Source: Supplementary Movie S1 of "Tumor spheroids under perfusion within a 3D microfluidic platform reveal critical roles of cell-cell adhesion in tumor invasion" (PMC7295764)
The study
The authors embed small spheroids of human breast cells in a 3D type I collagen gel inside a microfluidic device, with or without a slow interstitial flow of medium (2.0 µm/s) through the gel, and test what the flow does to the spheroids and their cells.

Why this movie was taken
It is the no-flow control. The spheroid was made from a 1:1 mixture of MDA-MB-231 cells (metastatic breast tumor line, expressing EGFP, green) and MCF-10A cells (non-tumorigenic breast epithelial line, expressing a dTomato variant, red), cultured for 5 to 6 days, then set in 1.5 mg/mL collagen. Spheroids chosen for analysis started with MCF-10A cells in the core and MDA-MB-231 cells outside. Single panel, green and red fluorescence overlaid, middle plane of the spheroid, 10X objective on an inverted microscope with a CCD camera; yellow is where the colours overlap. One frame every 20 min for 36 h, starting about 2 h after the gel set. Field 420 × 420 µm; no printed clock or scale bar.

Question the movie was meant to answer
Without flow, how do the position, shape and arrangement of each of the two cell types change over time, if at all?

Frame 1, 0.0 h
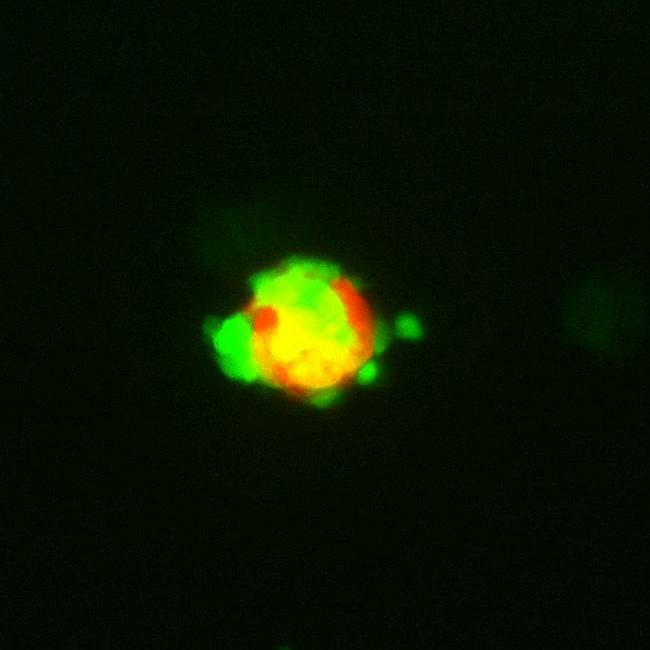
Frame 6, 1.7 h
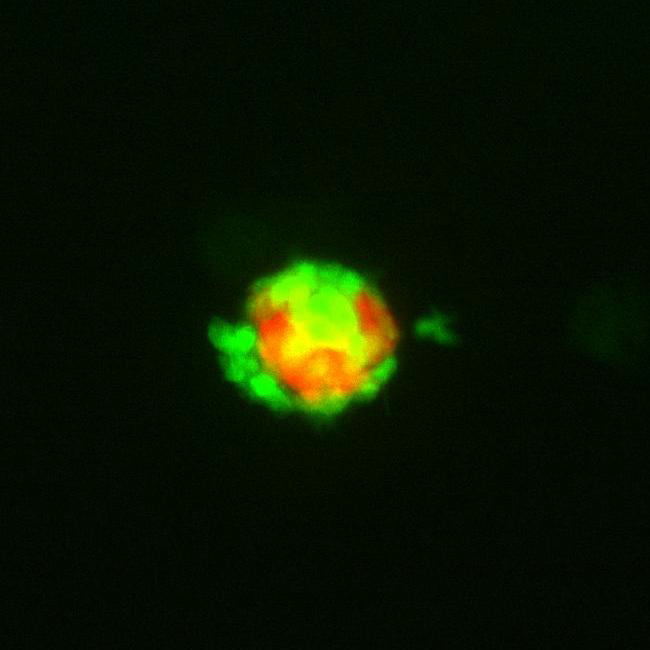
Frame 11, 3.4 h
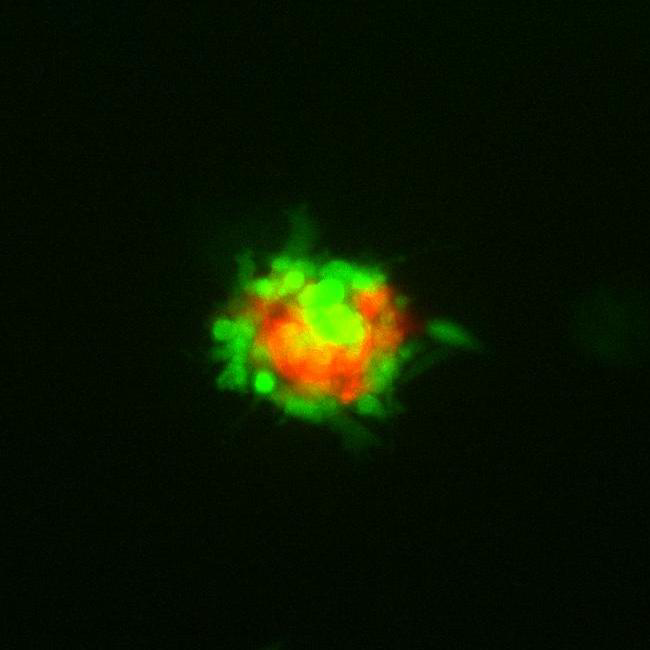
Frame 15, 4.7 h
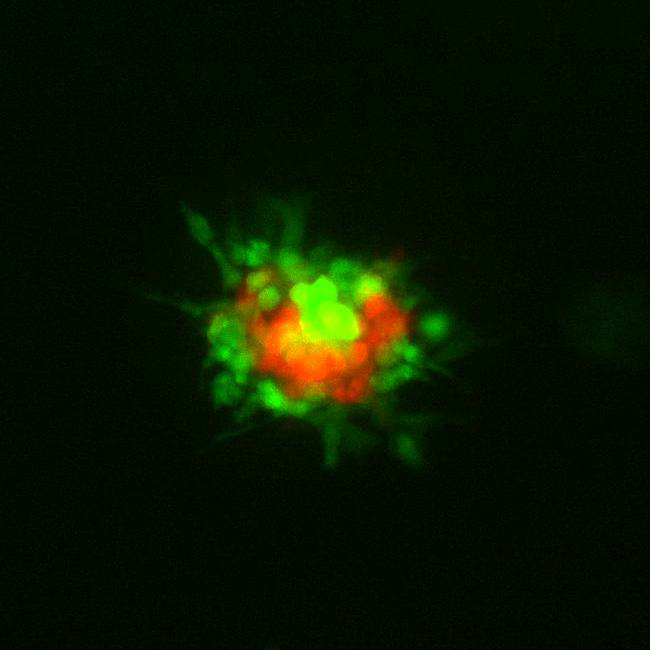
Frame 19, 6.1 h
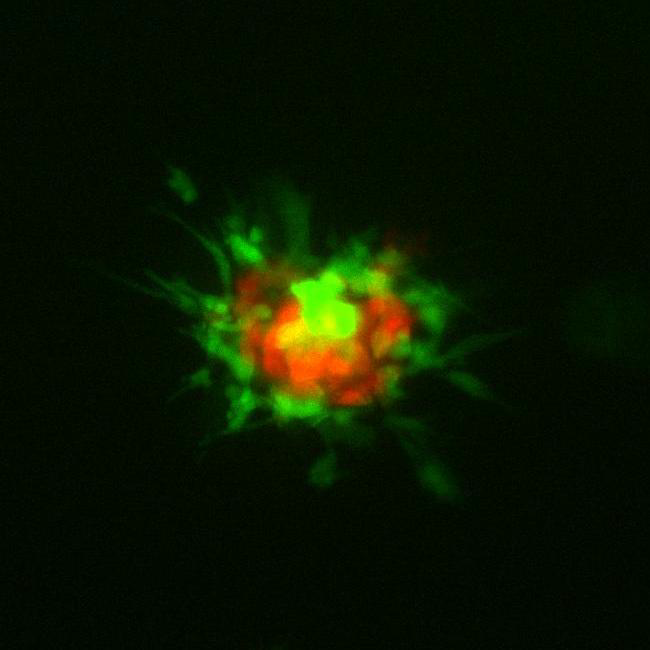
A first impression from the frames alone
The flank where MCF-10A cells lay exposed at the start is where their outgrowths later concentrate. Seen: at 0-2 h a bright dTomato bar reaches the margin on one upper flank, where the MDA-MB-231 coat is thin. The two prongs at 6.7-7.1 h, the flared front at 12.4-13.8 h, the tapered spindle at about 18-20 h and the broad sheet from about 20 h all arise on or next to that flank. The thickest MDA-MB-231 cluster was on the opposite side, where only small dTomato bodies come out. Inference: early contact between MCF-10A cells and collagen may set where collective invasion occurs, through integrin signalling, basement-membrane loss or a local leader cell. This competes with the summary's idea that departing MDA-MB-231 cells open the way, because the thickest coat did not give the main sheet.

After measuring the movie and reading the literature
Thin-coat flank and late epithelial sheet roughly coincide
In one clump of cells, the side where normal breast cells were most thinly covered by cancer cells is roughly where their broad sheet later spread, but other thin stretches stayed nearly quiet, the thickly covered side also let normal cells out, and the match is not beyond chance.

The first reader saw that the flank with red MCF-10A cells near the margin at the start is where red cells later spread, and inferred that early collagen contact may choose the site of invasion. The decisive test, across many no-flow spheroids, cannot be run: one two-colour no-flow movie exists. The test that could be run, coat thickness against outgrowth by angle, came out against the claim.

Part of the observation holds, in 1 of 1 spheroid. The red bar sits at 25-30 degrees; the green coat is thinnest at 35 and thickest at 185. A blunt red bulge is on this flank by frame 8. From 5 h on red outgrowth is largest around 45 degrees, and by 28-36 h about half lies at 0 and 45 degrees. Rotation is small and drift was removed.

The stronger statement fails. A thin green rim lies outside the bar. Two of four thin sectors, 270 and 315 degrees, give only 6-8% of late outgrowth each. The first distinct red body is at the left, beside the thick green clumps, at frames 12-14, before the upper-right prong. That side later reaches as far as the favoured one, 90 against 89 um, with less area. At 3-5 h exposure and outgrowth correlate negatively. Red share correlates only late (area 0.65, p 0.04-0.08; reach p 0.01); the coat measure never does (p 0.26-0.83). With several windows and measures in one spheroid, this is not beyond chance.

Close up, the prong leaves where the thin arc meets MDA-MB-231 cells; a green protrusion leaves that corner from frame 7 and greenish cells sit at the prong's base. The sheet fills in behind red strands bordered by green spindles. This is seen; that tumour cells help open the way is untested.

Repeats: S2, under flow, agrees by eye but fails the angular test in five of five windows. S3 and S5 are different spheroids; S6 is S2's red channel. The Fig. 2A control pair gives no clear match. Fig. S1 could not be displayed.

The paper averages over angle and, in what was read, does not address this. The nearest opened work, PMC13768457, links starting organisation to invasion in one-cell-type spheroids.

Conclusion: a local overlap in one spheroid, unsupported as a rule; mechanism untested. The authors' 17 control spheroids could decide it.

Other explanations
1) Early MCF-10A-collagen contact sets the site (first reader), about 20%. For: minimum coat 35 deg vs outgrowth peak 40 deg at 20-28 h; red bulge there by frame 8; late red-share r 0.65; S2 by eye. Against: thin EGFP rim over the bar; 2 of 4 thin sectors quiet; negative correlation at 3-5 h; coat p 0.26-0.83; S2 test 0 of 5 windows. Integrin, basement membrane and leader-cell steps untested.
2) Departing or protruding MDA-MB-231 cells open the way, about 15% as sole cause. For: green protrusions and cells at the prong base before red emerges, green spindles along the sheet edge; the left red body lies among the breaking left green cluster. Against: green cells leave in nearly every direction but red sheets in few; no lead-lag count made. The reader's argument against it is weak, since the thick side gave an early outgrowth and the same late reach.
3) Display or geometry (out-of-focus coat, saturation), about 5%: the bar is real in red, but exposure above and below the plane is invisible.

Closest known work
Nearest opened paper: PMC13768457 (passages): MDA-MB-231-only spheroids; starting cell arrangement and regional heterogeneity go with invasion timing and shape, and many protrusions reduce to a few dominant ones. Same idea that starting arrangement matters; differs in one cell type and no coat over epithelial cells. Left as new if true: gaps in a tumour-cell coat predicting where non-tumorigenic epithelium spreads; not shown here. PMC7295764 (source, opened): same system, no angular analysis. Abstract only: PMC9498339, spheroids in basement membrane invade through perforations; gap in matrix, not in a cell coat. PMC11161601, collagen I drives leader cells in breast organoids. PMC4741718, normal mammary cells induce carcinoma protrusions by laminin, the opposite direction. PMC12950161 and PMC10350096, compressed MDA-MB-231 and MCF-10A spheroids in collagen. From memory, not found in the searches, only a lead: Carey et al. 2013, malignant cells leading MCF-10A invasion from mixed spheroids, closest to rival 2.

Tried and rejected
Treating S3 green and S5 red as one spheroid to gain a second no-flow case: rejected, frame-to-frame shifts uncorrelated (0.01, -0.01) while true pairs S1 red/green gave 0.79, 0.60 and S6/S2 gave 0.69, 0.42. S6 as independent: rejected, red channel of S2, r 0.99. First S2 test centred on the green-plus-red mass gave r 0.71, p 0.03 at frames 12-18: rejected because the red core was off-centre; re-centred on red, r -0.16 to 0.29, p at least 0.26. Other thresholds and gaps did not change the S1 result.

